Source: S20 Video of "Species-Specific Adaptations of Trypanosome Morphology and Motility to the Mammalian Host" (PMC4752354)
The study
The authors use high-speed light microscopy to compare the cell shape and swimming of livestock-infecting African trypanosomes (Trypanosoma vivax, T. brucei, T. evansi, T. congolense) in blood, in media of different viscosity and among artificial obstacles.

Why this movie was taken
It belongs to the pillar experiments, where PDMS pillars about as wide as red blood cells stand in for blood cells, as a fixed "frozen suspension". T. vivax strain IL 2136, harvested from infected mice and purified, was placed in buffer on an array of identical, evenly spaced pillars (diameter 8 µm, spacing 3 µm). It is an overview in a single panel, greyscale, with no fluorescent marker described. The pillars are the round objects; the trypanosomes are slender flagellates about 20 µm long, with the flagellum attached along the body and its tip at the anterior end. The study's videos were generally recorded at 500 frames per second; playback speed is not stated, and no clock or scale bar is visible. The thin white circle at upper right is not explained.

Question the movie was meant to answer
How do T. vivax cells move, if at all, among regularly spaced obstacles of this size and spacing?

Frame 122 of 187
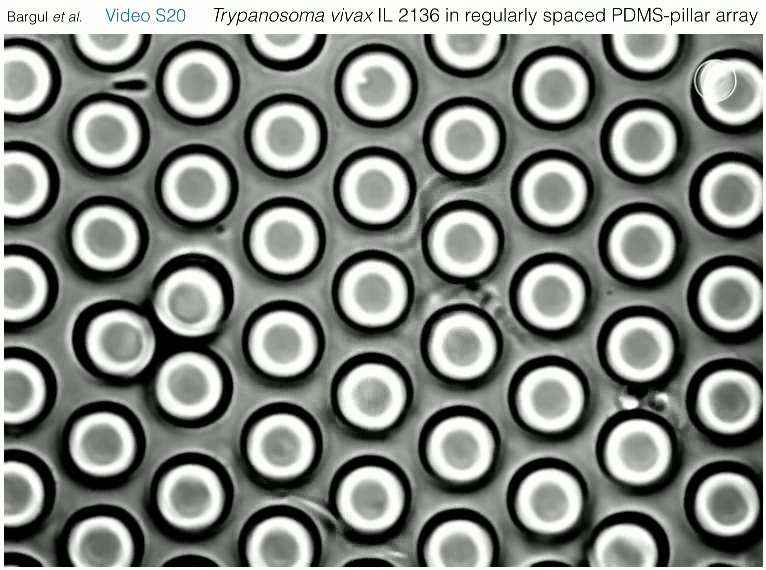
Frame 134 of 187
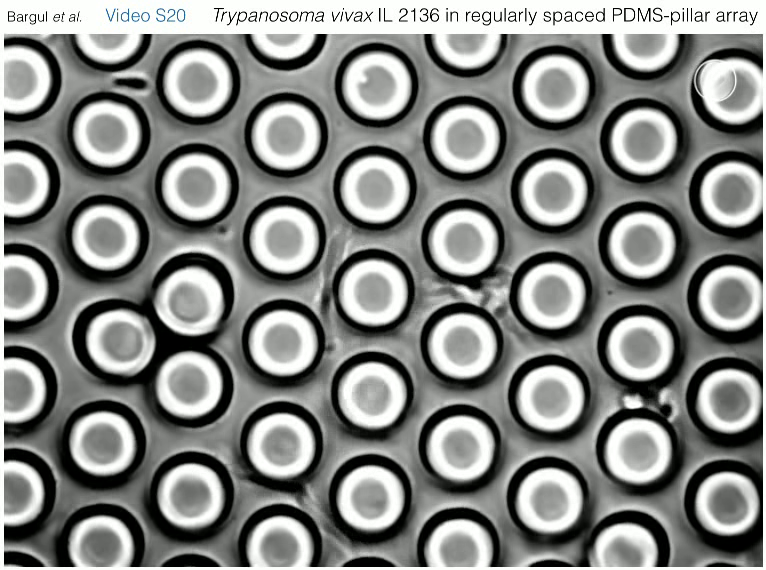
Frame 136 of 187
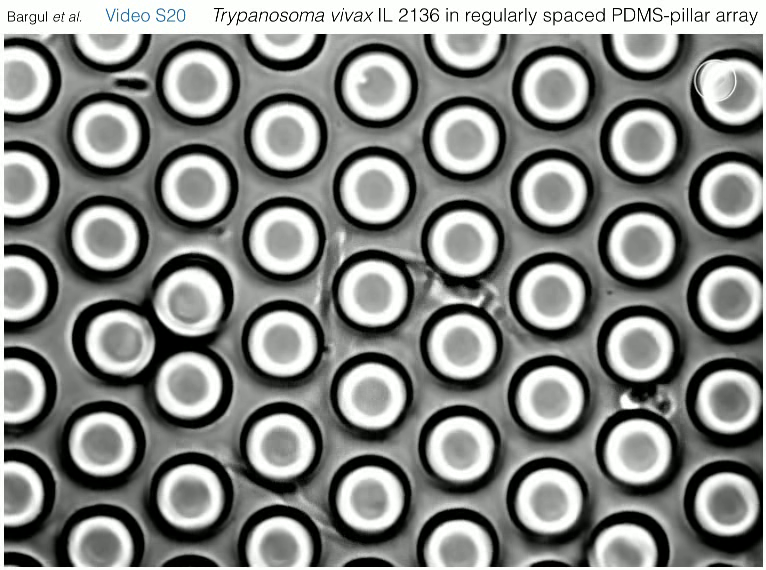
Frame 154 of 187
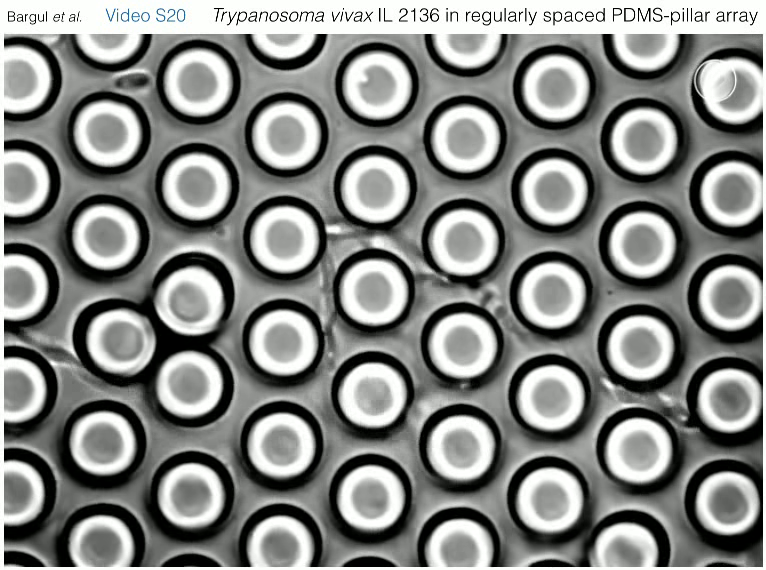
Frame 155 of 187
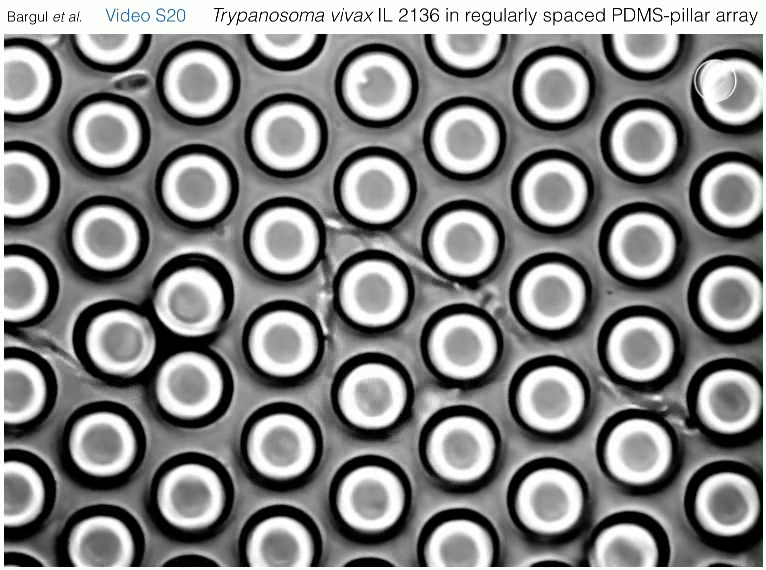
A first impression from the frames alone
A T. vivax cell leaves the gap with its bulky end leading and thin end trailing. Seen: a dark, thick stretch emerges first and arcs over the pillar, and the finest process lies behind, toward the beads, at 154-155. The other travelling cells have a thin process in front. Known from the notes: T. brucei can swim backward among narrowly spaced pillars. Inference: this cell may be swimming posterior first, perhaps with a reversed beat, as an escape from a blocked gap. Thickness is confounded by tilt and focus, and a second cell's rear shares the junction.

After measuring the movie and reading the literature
Trapped parasite backs out briefly, possibly tail first
One T. vivax cell, folded in a debris-blocked gap between pillars, slid out by about one pillar spacing and then rocked to and fro; its trailing end looks like the thin flagellar end in most but not all frames, so it may have backed out tail first, and the direction of its flagellar beat could not be read.

African trypanosomes normally swim with the thin flagellar tip in front. Did one T. vivax cell leave a blocked gap the other way round? The decisive test, the direction of the flagellar wave during the exit, could not be read, there is no marker for either pole, and this is one event in one cell.

What is seen: a cell is folded beside debris in the central gap in frames 117-134, unfolds at 135, slides over the next pillar and reaches the upper-left junction by 142. Jitter is below 0.6 px. Its boxed centre shifts about 11 µm and its trailing tip 6.8 µm.

Which end led? In two cells of known forward travel the front is the fainter end in 6 of 7 hand-traced frames, though about 30% of automatically traced frames mislead. Fig 5B, S22 and S10 show the same anatomy: slender anterior, broad posterior. In the focal cell, with the stalled neighbour removed, the trailing end is clearly fainter in 7 of 9 exit frames, and fainter than the cell's own middle in 6 of 9. A faint strand projects 3-4 µm toward the beads at 149-151. Against this, frames 137 and 139 show no difference; before the leading end defocuses only 1 of 3 frames supports the claim; an uncorrected trace was split 10 to 8; and at 154-155, the frames first cited, the bead end is not the finer. I put posterior-first at about 60%.

Nor is it a clean departure. The tip then moves 5.3 µm back toward the gap and withdraws 4.9 µm; at 142 and 159 the cell is in almost the same place. Elastic unfolding, or a hidden turn followed by a flagellum-first exit, is not excluded. Reversed beat and escape are untested.

Specialists would not be surprised. The nearest paper opened, PMC3499580, reports about half of persistent T. brucei swimmers in narrow pillar arrays moving backward, flagellum trailing, by base-to-tip beats, proposed as trap escape. Other trypanosomes back up in confinement too. The source paper reports backward movement of T. vivax IL1392 in blood and frequent T. vivax reversals at high viscosity, and says all its species can do it. It does not mention this cell; the S20 legend speaks of slowing and halting, and Fig 8 plots speed without direction. I saw no second example in S21 or S22.

Verdict: a real but single, ambiguous event; at most a new species-and-setting instance of known behaviour.

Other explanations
1. Flagellum-first exit after an unseen turn while folded at 117-134; tilt or defocus makes the rear look thin: about 30%. For: level at 137 and 139, pointed leading tip, C1's known rear also looks tapered or dotted at 86-87. Against: repeated thin bead-side end at 144-151 and 160-161.
2. No net swimming: elastic unfolding of a compressed cell plus tumbling, ends rising out of focus: about 25% as main cause of the displacement (overlaps the others). For: nearly the same place at 142 and 159; projected length varies 12-19 µm. Against: both ends moved the same way at 137-142.
3. Bulky leading part is the second swimmer's rear: about 5% as a full explanation. The cells are separate at 135-139 and the sign survives subtraction of that cell and comparison with the middle of the focal cell. It does bias uncorrected profiles after 140.
4. Drift, splice or compression artefact: under 3%.

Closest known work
Nearest: PMC3499580 (opened). T. brucei: about half of persistent swimmers in narrower pillar arrays and collagen move backward 'with the flagellum trailing' by base-to-tip beats, proposed as trap escape (Video S11, 4 µm spacing). Same: pillars, flagellum trailing, escape idea. Different: sustained, wave traced, T. brucei. Left as new: only the species and the brief to-and-fro form, from one cell.
PMC4752354 (source, opened): T. vivax IL1392 brief reversal in blood; backward T. evansi and T. congolense; no backward pillar case mentioned.
PMC5570225 (opened): tsetse-stage T. brucei in narrow folds reverse waves and back out of the trap.
PMC6759355 (opened): T. carassii swims backward in compact fin tissue and inverts by a whip-like motion.
PMC9536576 (search result only; not opened): T. brucei dynein light chain and beat direction.

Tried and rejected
The corridor kymograph gave no wave direction: bends are pinned by the pillar, the body leaves focus, frames are decimated. The first automatic profiles of the focal cell cut off its leading end after 140 and mixed in the second cell; they were split 10 to 8 and were redone, then retested against the cell's own middle at three thresholds. Endpoints in checks were placed by hand, knowing the hypothesis. A dim streak near (340-390, 335-345) looked like a flagellum ahead of the cell at 129-131 but remains after the cell has left. A dark tip dot does not mark either pole: it is seen at C3's known front and C1's known rear. S21 is one clip looped about every 41 frames and cannot count as several events.

